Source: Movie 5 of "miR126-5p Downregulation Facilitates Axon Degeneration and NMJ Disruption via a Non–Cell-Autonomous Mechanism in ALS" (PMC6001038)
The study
The authors grow mouse spinal cord explants and primary skeletal myocytes in two compartments of a microfluidic chamber joined by microgrooves, so that only motor axons reach the muscle. They test how ALS-linked mutations in muscle, and the microRNA miR126-5p, affect axons and neuromuscular function.

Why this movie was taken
It is an example from the contraction assay, in which myocytes in contact with axons are filmed about 7 days after co-culture begins and intensity changes at high-contrast spots are used to trace movement. The myocyte is described as innervated, carries SOD1 G93A and was made to express miR126-5p; miR142 is the control microRNA in the study. Single bright-field panel, a long narrow strip with no fluorescent marker; no structures are labelled. Methods give a 20× objective and about 33 frames per second; the printed clock runs from 0 to 32.901 s, and many file frames are duplicates. Scale bar 25 µm.

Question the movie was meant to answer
Does this innervated myocyte move during the recording, and if so, with what pattern over time?

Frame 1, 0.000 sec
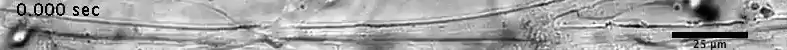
The system is a skeletal myotube carrying the ALS mutation SOD1 G93A, made to express miR126-5p and co-cultured for about a week with motor axons that reached it through microgrooves. In a working neuromuscular junction, an axon spike releases acetylcholine, the receptors depolarise the muscle membrane, the sarcoplasmic reticulum releases calcium, and actomyosin shortens the cell until calcium is pumped back. Cultured myotubes can also twitch without nerve input, so movement alone would not prove transmission. The recording asks whether this cell, described as innervated, contracts, and whether it does so singly, rhythmically or in bursts; the implied question is whether miR126-5p preserves function that mutant muscle tends to lose.

At time zero the muscle appears elongated and intact: long, nearly parallel borders run along the strip, probably the edges of one or more myotubes, with a granular patch toward one end that may be organelle-rich cytoplasm around nuclei or debris on the cell. Finer processes cross or join these borders and could be axons, but without a marker neither they nor a synapse can be identified. No sarcomere striations are resolved. One frame cannot distinguish rest from contraction; these refractile edges and granules are the landmarks that any shortening should displace.

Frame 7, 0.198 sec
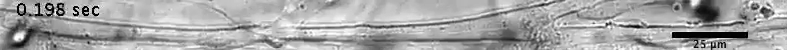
The myotube is already moving as the recording opens, and it is probably relaxing from a twitch. Between the crossing processes and the granular patch, the upper border and the granule beneath it drop about 0.5 µm toward the lower border within roughly 0.14 s, then stop. The same border drops on the other side of the crossing processes, between them and the rounded body, and the lower border follows by a smaller distance. The rounded body and the crossing point stay put, so this is not drift of the whole field.

A long cell held at fixed points should straighten when it shortens and sag when it lengthens again, so a border that sags this quickly fits tension being released. Calcium is probably being pumped back into the sarcoplasmic reticulum and cross-bridges are detaching. The start of the twitch was not recorded, and a neighbouring cell letting go could look the same, so the reading needs a repeat to secure it. Nothing here shows what triggered it.

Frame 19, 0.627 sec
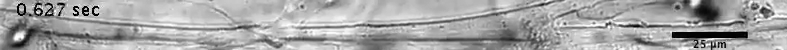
The myotube contracts again, which shows that the opening drop was a relaxation and that the sagging position is rest. After a still moment of about 0.2 s, the upper border between the crossing processes and the granular patch begins to rise away from the lower border at about 0.4 s. It peaks near 0.5 s, falls partway, and peaks again near 0.63 s, each time about half a micrometre from rest. The segment between the rounded body and the crossing processes rises in step, while the crossing point and the rounded body stay fixed.

Each rise probably reflects one release of calcium from the sarcoplasmic reticulum that lets cross-bridges form and pull the slack cell straighter between its attachments. The second twitch begins before the first has fully relaxed, so calcium or bound cross-bridges probably carry over. Two twitches about 0.14 s apart suggest a rapid train is starting. A motor axon firing repeatedly could drive it, but so could the muscle's own excitability.

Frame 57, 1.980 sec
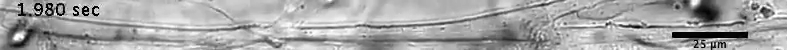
The myotube fires a burst of twitches and then pauses. The train continues to about 1.3 s, with the upper border rising about half a micrometre each time. The clearest twitches are about 0.14 s apart, and between them the border usually falls only partway. It then sinks to its sagging rest position for about 0.3 s, twitches twice near 1.6 and 1.7 s, and is at rest again from about 1.8 s.

Incomplete relaxation within the train is what partial summation would produce: the next calcium release arrives before the last has been cleared, so tension is partly held. Other work on cultured muscle reports fused twitching at above about 8 Hz (PMC10427763), not far from the rate here. Views are about 0.07 s apart, so twitches faster than about seven per second would be missed or blended. The pauses show that the cell relaxes promptly once excitation stops. The burst-and-pause pattern is compatible with intermittent firing of a motor axon, but the movie does not record the axon.

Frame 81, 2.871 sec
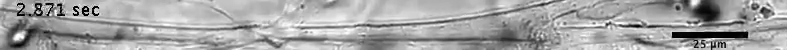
The myotube rests and then starts a second train. Its borders hold their sagging position until about 2.4 s, completing a pause of about 0.6 s. The upper border then rises in repeated twitches with clear peaks near 2.4, 2.6 and 2.9 s, and the cell is near full displacement as this interval ends. Early in this train the border returns almost to rest between twitches, and later it relaxes less completely.

The pause is probably a gap in excitation, not exhaustion, because the new twitches reach about the same half-micrometre height as before. The falling depth of relaxation suggests that calcium or attached cross-bridges carry over as the train proceeds. The whole stretch between the rounded body and the granular patch moves in the same rhythm, bowing least at the crossing processes, so they mark a point where the cell is held down or stiffened. An axon that falls silent and fires again would give this pattern, as would a bursting muscle membrane.

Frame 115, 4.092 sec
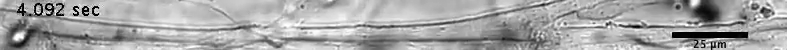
The myotube sustains its second train until about 3.75 s, then relaxes. The train has lasted about 1.3 s, with at least six twitches, and ends with a peak as high as the first. For part of it the upper border stays well above rest, so tension is either partly fused or changing faster than these views can follow. It then loses most of its displacement within about 0.1 s and settles the last few hundredths of a micrometre over a few tenths of a second.

The two-step fall fits rapid detachment of most cross-bridges as calcium is pumped back, followed by a slower tail of residual tension or elastic recoil. The sequence now looks like bursting: trains of roughly a second or less, separated by rests of about 0.3 to 0.6 s. It is not a regular single beat. The crossing process keeps its shape and place throughout, so it is probably anchored to the substrate or to the cell at a fixed point.

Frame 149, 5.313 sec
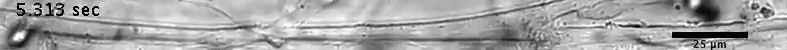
The myotube produces a brief pair of twitches and then begins another train. The pair peaks near 4.3 and 4.45 s. The borders then rest in their sagging position for about half a second, and three more peaks come between 5.0 and 5.3 s, about 0.14 s apart. In the pair, the border returns nearly to rest between twitches, so these are close to separate contractions.

The bursts so far shorten the cell along its length as well as straightening it. At each peak, granules near the rounded body and near the granular patch are both drawn toward the crossing processes by about 0.2 µm, while the rounded body itself hardly moves. Opposite movements converging on one region cannot be stage drift and fit active shortening of the stretch between. The shortening is only a fraction of a percent of that length, as expected if the cell pulls against firm attachments. Bursts vary in length from two twitches to more than six, so the excitation is irregular.

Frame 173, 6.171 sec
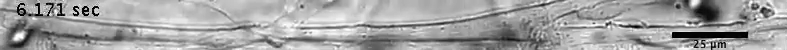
The myotube finishes a four-twitch train near 5.5 s, rests for about 0.2 to 0.3 s, twitches twice at about 5.8 and 6.0 s, and is relaxed again from about 6.1 s. Each peak lifts the upper border about half a micrometre and nearly the same height is reached every time.

Even peak height suggests that each excitation releases a similar amount of calcium, or that the attachments limit how far the cell can move. Between the two last twitches the border falls most of the way, so this pair is less fused than the longest trains. The granular patch and the rounded body show no lasting displacement, and the cell returns to the same rest position after each burst, so the contractions are fully reversible so far. Irregular pairs and trains would suit a motor axon firing in short volleys, although muscle grown without neurons can also fire in bursts (PMC5095645).

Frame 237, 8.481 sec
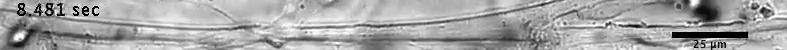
The myotube becomes less active but keeps bursting. After about 0.7 s at rest it gives three twitches between 6.75 and 7.05 s, rests again for about 0.65 s, gives a pair near 7.8 and 7.9 s, and begins a further contraction at about 8.2 s that still holds the upper border about half a micrometre above rest at 8.48 s.

Twitch height has not fallen, so the longer pauses more likely reflect fewer excitations reaching the contractile apparatus than weakening of it. In the triplet each twitch relaxes almost completely, while in the last contraction the border stays raised for two or three views in succession, either a partly fused response or twitches too fast to separate here. The muscle is active for about a third of this stretch, against about half or more in most of the earlier ones. The borders return to the same rest line in each pause, so resting tension is steady. Whether the axon, the synapse or the muscle membrane sets these pauses cannot be told.

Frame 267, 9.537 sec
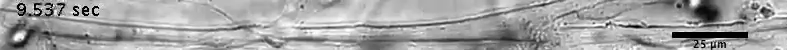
The myotube relaxes from its last contraction by about 8.6 s, rests for roughly 0.3 s, and gives three twitches near 9.05, 9.2 and 9.35 s before resting again. Each lifts the upper border by about 0.4 to 0.5 µm, and the border falls back at least most of the way between them, so they are nearly separate contractions.

The same short volley of twitches about 0.14 s apart has now recurred several times, which argues for excitation arriving in groups. A short burst of motor-axon spikes, each releasing acetylcholine and triggering calcium release, would do this; so would spontaneous bursting of the muscle membrane. The rounded body and the crossing point remain fixed as the segments on both sides of the crossing rise together, so the mechanical activity spreads along the whole visible stretch within one view. The cell shows no gradual rise in resting tension between volleys.

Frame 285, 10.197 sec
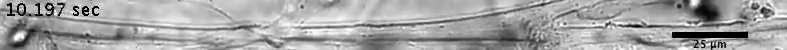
The myotube starts another train at about 9.7 s. Its upper border peaks near 9.8, 9.9, 10.05 and 10.2 s, each time about half a micrometre from rest, and only partly relaxes between peaks. The interval ends with the cell at a peak.

The spacing of about 0.14 s matches the earlier trains, so the fast rhythm within a burst is conserved even though the lengths of bursts and pauses vary. That could reflect a preferred firing rate of the driving axon or the recovery time of the muscle membrane, and the interval between views, half as long, also limits how precisely the rate can be known. Peak height is unchanged after ten seconds of activity, so calcium stores, energy supply and excitation-contraction coupling are probably keeping up. The segments on both sides of the crossing processes still rise together, while the crossing itself stays anchored.

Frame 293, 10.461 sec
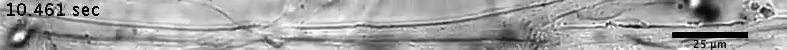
The myotube relaxes as its train ends. Between 10.2 and about 10.35 s the upper border and the granule beneath it fall about half a micrometre toward the lower border. The lower border moves a little the same way, and all of them then stay in the sagging rest position through 10.46 s. The rounded body stays put.

This is the release of tension, not its onset: the border had been lifted by the preceding twitches, and it returns to the same line it held in earlier pauses. Nearly all the displacement is lost in about 0.13 s, which implies prompt calcium reuptake and cross-bridge detachment in this mutant muscle. The crossing process keeps the same bent shape at the lower border as in earlier rests, so the contraction has not reshaped it. Why the train stopped here, whether from axonal silence or a fall in muscle excitability, is not shown.

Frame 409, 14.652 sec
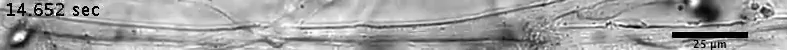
The myotube gives its longest train so far. A first burst at 10.7 to 11.15 s holds the upper border raised for several views. After about 0.3 s of rest, a second runs from 11.4 to about 12.9 s with at least nine twitches. A pause of about 0.85 s follows, then four twitches between 13.7 and 14.2 s, and rest to 14.65 s. Peaks stay near half a micrometre, so force is probably kept up through 1.4 s of nearly continuous activity. Incomplete relaxation between twitches suggests partial summation, although a faster rhythm could be blended here.

A slower change begins beside this activity. Viewed only in the pauses, the granular patch creeps about 0.5 µm toward the crossing processes and about 0.35 µm toward the lower border, and its pattern starts to rearrange, while a speck beside it stays fixed. Organelles may be displaced by a slow local contraction, or granular material may be sliding over the cell; a local change in height could contribute.

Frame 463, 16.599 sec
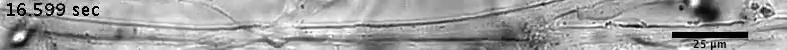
The myotube continues to twitch, now in shorter and more scattered events. A raised phase at about 14.95 to 15.15 s contains two peaks, and further twitches come near 15.7 and 16.2 s, with 0.3 to 0.5 s of rest between them. Another reaches its peak at 16.6 s. The rise at 16.2 s, from sagging rest to about 0.45 µm, is therefore a contraction that moves the border away from the lower border, and the cell relaxes again before the next.

The shift from a train of nine to single twitches shows that excitation is irregular, while the near-constant height of the better resolved twitches suggests that the muscle still responds fully when excited. The granular patch keeps creeping toward the crossing processes, to about 0.7 µm from its original place, as neighbouring landmarks hold still. Because this slow shift is measured between twitches and does not reverse with them, it is a separate process, possibly slow local tension or movement of organelles or overlying material.

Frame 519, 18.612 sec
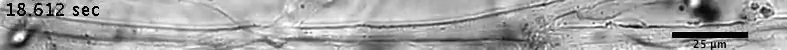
The myotube twitches in small groups: twice near 16.6 and 16.75 s, twice near 17.25 and 17.4 s, and a longer contraction from about 17.75 to 18.15 s in which the upper border stays largely raised. Between groups it sags back to rest, as at about 17.1 and 17.6 s, and it rests again from about 18.25 to 18.6 s. Contraction lifts the upper border about half a micrometre away from the lower border, and relaxation lets it fall.

Repeated calcium release and reuptake probably drives each cycle, with tension partly summed in the longer event. The crossing processes and the rounded body remain fixed, so the muscle is pulling between stable attachments. The granular patch has now moved about 0.85 µm toward the crossing processes and stops there by about 17 to 18 s, so its slow rearrangement has largely finished although twitching goes on. That difference in time course weakens the idea that twitches alone push it along.

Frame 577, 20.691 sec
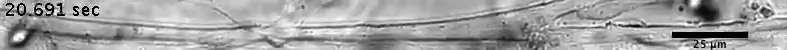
The myotube keeps bursting at full amplitude. Twitches near 18.8 and 19.05 s are followed by about 0.6 s of rest. A longer active phase from 19.6 to about 20.1 s contains at least three peaks, and after another rest of about half a second a new train begins, reaching its peak at 20.69 s. The strongest of these twitches lift the upper border by about half a micrometre.

Pauses of about half a second, recurring between bursts of varied length, suggest that excitation is gated on and off, not that the muscle is tiring. The crossing process keeps its bent shape at the lower border at rest and during contraction, which fits an anchored process or a stiff attachment and gives no sign that it is being tugged. The granular patch now holds its new arrangement while the borders beside it move with every twitch, so its slow shift is not simply carried by them. Axonal drive is plausible for an innervated cell but is not recorded.

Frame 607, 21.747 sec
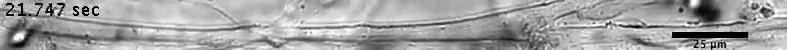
The myotube continues the train under way and then relaxes. The upper border peaks near 20.85, 21.0 and 21.35 s, still about half a micrometre above rest, and in the last part of the train it stays raised between twitches. From about 21.4 s it lies in the sagging rest position, and it remains there to 21.75 s.

Most of the displacement is lost within about 0.1 s of the last peak, with a small tail over the next few tenths of a second, the same two-step relaxation seen after earlier bursts. Rapid calcium reuptake and cross-bridge detachment, followed by slower recovery of residual tension, would explain it. Relaxation has not visibly slowed after some twenty seconds of repeated bursts, which argues against marked fatigue or calcium overload. The crossing process and rounded body stay fixed. The interval shows a burst ending cleanly, but not why the excitation stopped.

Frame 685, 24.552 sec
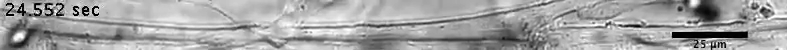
The myotube passes from sparse twitching to a strong train. It first completes one of its longest rests, about 0.8 s, ending in a single twitch at 22.2 s. After half a second it twitches twice near 22.8 and 22.9 s, rests for about 0.65 s, and then gives at least seven twitches between 23.6 and 24.6 s. It is at a peak as the interval ends.

The isolated twitch is informative because nothing overlaps it: the upper border rises about half a micrometre within about 0.1 s and has nearly returned 0.15 s later. This short cycle explains why twitches only 0.14 s apart in the train partly merge. Most excitations, single or in a train, give similar peaks, so displacement is already close to its ceiling with one twitch, perhaps because the attachments limit it. Most twitches in the train are about 0.14 s apart, as in earlier bursts. Rests of this length with full recovery again point to intermittent excitation.

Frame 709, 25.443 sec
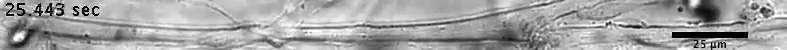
The myotube ends its train just after 24.55 s and sags back to rest by about 24.7 s. A further contraction then holds the upper border raised from about 24.85 to 25.2 s, and the cell is at rest again from about 25.3 s. The lowered borders near 24.7 s are thus the relaxed position between two contractions.

The second contraction stays raised without separate twitches being resolved. It may be a partly fused response, in which calcium is released again before it has been cleared, or a rapid series sampled between its peaks. Its peak displacement is about 0.4 µm, somewhat below the usual half micrometre, which could reflect a weaker response or a missed peak. The rounded body and the crossing process stay fixed and the granular patch keeps its later arrangement. Bursting therefore continues, with rests of only a few tenths of a second here.

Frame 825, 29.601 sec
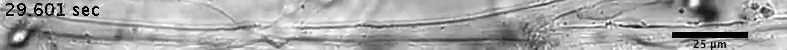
The myotube goes through another cycle from sparse to dense activity. It rests until 26.0 s, gives a single twitch and another brief contraction near 26.35 s, then produces two trains close together: at least six twitches from 26.65 to 27.5 s and four from 27.8 to 28.25 s. A single contraction near 28.7 s is followed by about 0.7 s of rest before the border begins to rise again at about 29.5 s.

Peaks in the trains are steady near half a micrometre, so the muscle is not losing contractile response. Within them the border relaxes only partly, and between them it settles fully, again fitting grouped excitations with limited summation. The granular patch stays close to its later position and drifts back only slightly, so its rearrangement is largely lasting while the twitches are wholly reversible. Grouped firing of a motor axon and bursting of the muscle membrane both remain possible drivers.

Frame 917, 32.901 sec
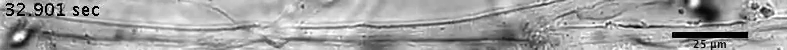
The myotube keeps bursting almost to the end. It completes a contraction near 29.65 s, twitches twice at about 30.2 and 30.3 s, gives four twitches from 30.65 to 31.1 s, and a final train from about 31.7 to 32.4 s. It then relaxes and lies at rest to 32.9 s. The last peaks lift the upper border about 0.55 µm, as high as any earlier.

Over the whole recording the cell shows more than a hundred resolved twitches in irregular bursts. The commonest spacing within bursts is about 0.14 s, and rests last about 0.3 to 0.9 s. Similar peak heights and prompt relaxation throughout indicate that excitation-contraction coupling and calcium reuptake hold up for half a minute. The granular patch ends rearranged, unlike the borders, which return to rest. The true rate could be higher, because views 0.07 s apart are near its limit. This vigorous pattern fits the cell's description as innervated, but axonal drive needs nerve block to prove it, and a miR126-5p effect needs many control cells.

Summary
In a working neuromuscular junction, axon-released acetylcholine depolarises the muscle, calcium leaves the sarcoplasmic reticulum, and cross-bridges shorten the cell until calcium is pumped back. Muscle grown without neurons can also contract spontaneously and fire in bursts (PMC5095645). This SOD1 G93A myotube, made to express miR126-5p, twitches throughout the 33 s recording, starting with a relaxation already under way at time zero. Each twitch lifts its sagging upper border by about half a micrometre and draws granules on either side of the crossing processes toward them by about 0.2 µm. The rounded body and the crossing point stay fixed, so the cell probably shortens between firm attachments. Twitches come in irregular groups, from single events to a train of at least nine lasting about 1.4 s (11.4–12.9 s), separated by rests of about 0.3–0.9 s. Within trains the border relaxes only partly; after them it loses most of its displacement within about 0.1 s. Peak height does not fall. Separately, the granular patch creeps nearly 1 µm from about 9 to 17 s and stays largely rearranged.

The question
Yes: the myocyte moves, repeatedly and in bursts. More than a hundred twitches are resolved, and the cell is displaced for about half the recording. The commonest interval within bursts is about 0.14 s, or roughly seven per second, but views 0.07 s apart are near the limit for that rate, so faster twitches could be missed or blended. Movement is small but coordinated across both segments of the cell. The study's example of a nonbursting SOD1 G93A myocyte expressing miR142, measured in the same way, shows border movement of no more than about 0.04 µm. That contrast fits better function with miR126-5p, but two chosen cells cannot establish it, and movement alone does not prove axonal drive.

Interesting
1. The upper border swings most midway between the crossing processes and the granular patch, and again between those processes and the rounded body, with almost no movement at the crossing. The cell is probably pinned there, so small shortening appears as straightening of each span; a contracting neighbour could also pull this border. Confidence is moderate. A membrane label with calcium imaging would show which cell generates force.

2. Fast, similar twitches are grouped into trains separated by variable rests. Motor axons may fire in volleys, or the muscle membrane may burst by itself. Confidence is high for the pattern and low for its source. Paired axonal and muscle calcium recording, before and after acetylcholine receptor block, would separate these.

3. The granular patch moves toward the crossing processes and the lower border over about 8 s, then stays near its new place while twitching continues. Organelles may be displaced by slow local tension, or overlying material may slide; a local height change could contribute. Confidence is high that the pattern changes and low for its cause. Organelle and membrane labels, with myosin block, would test this.

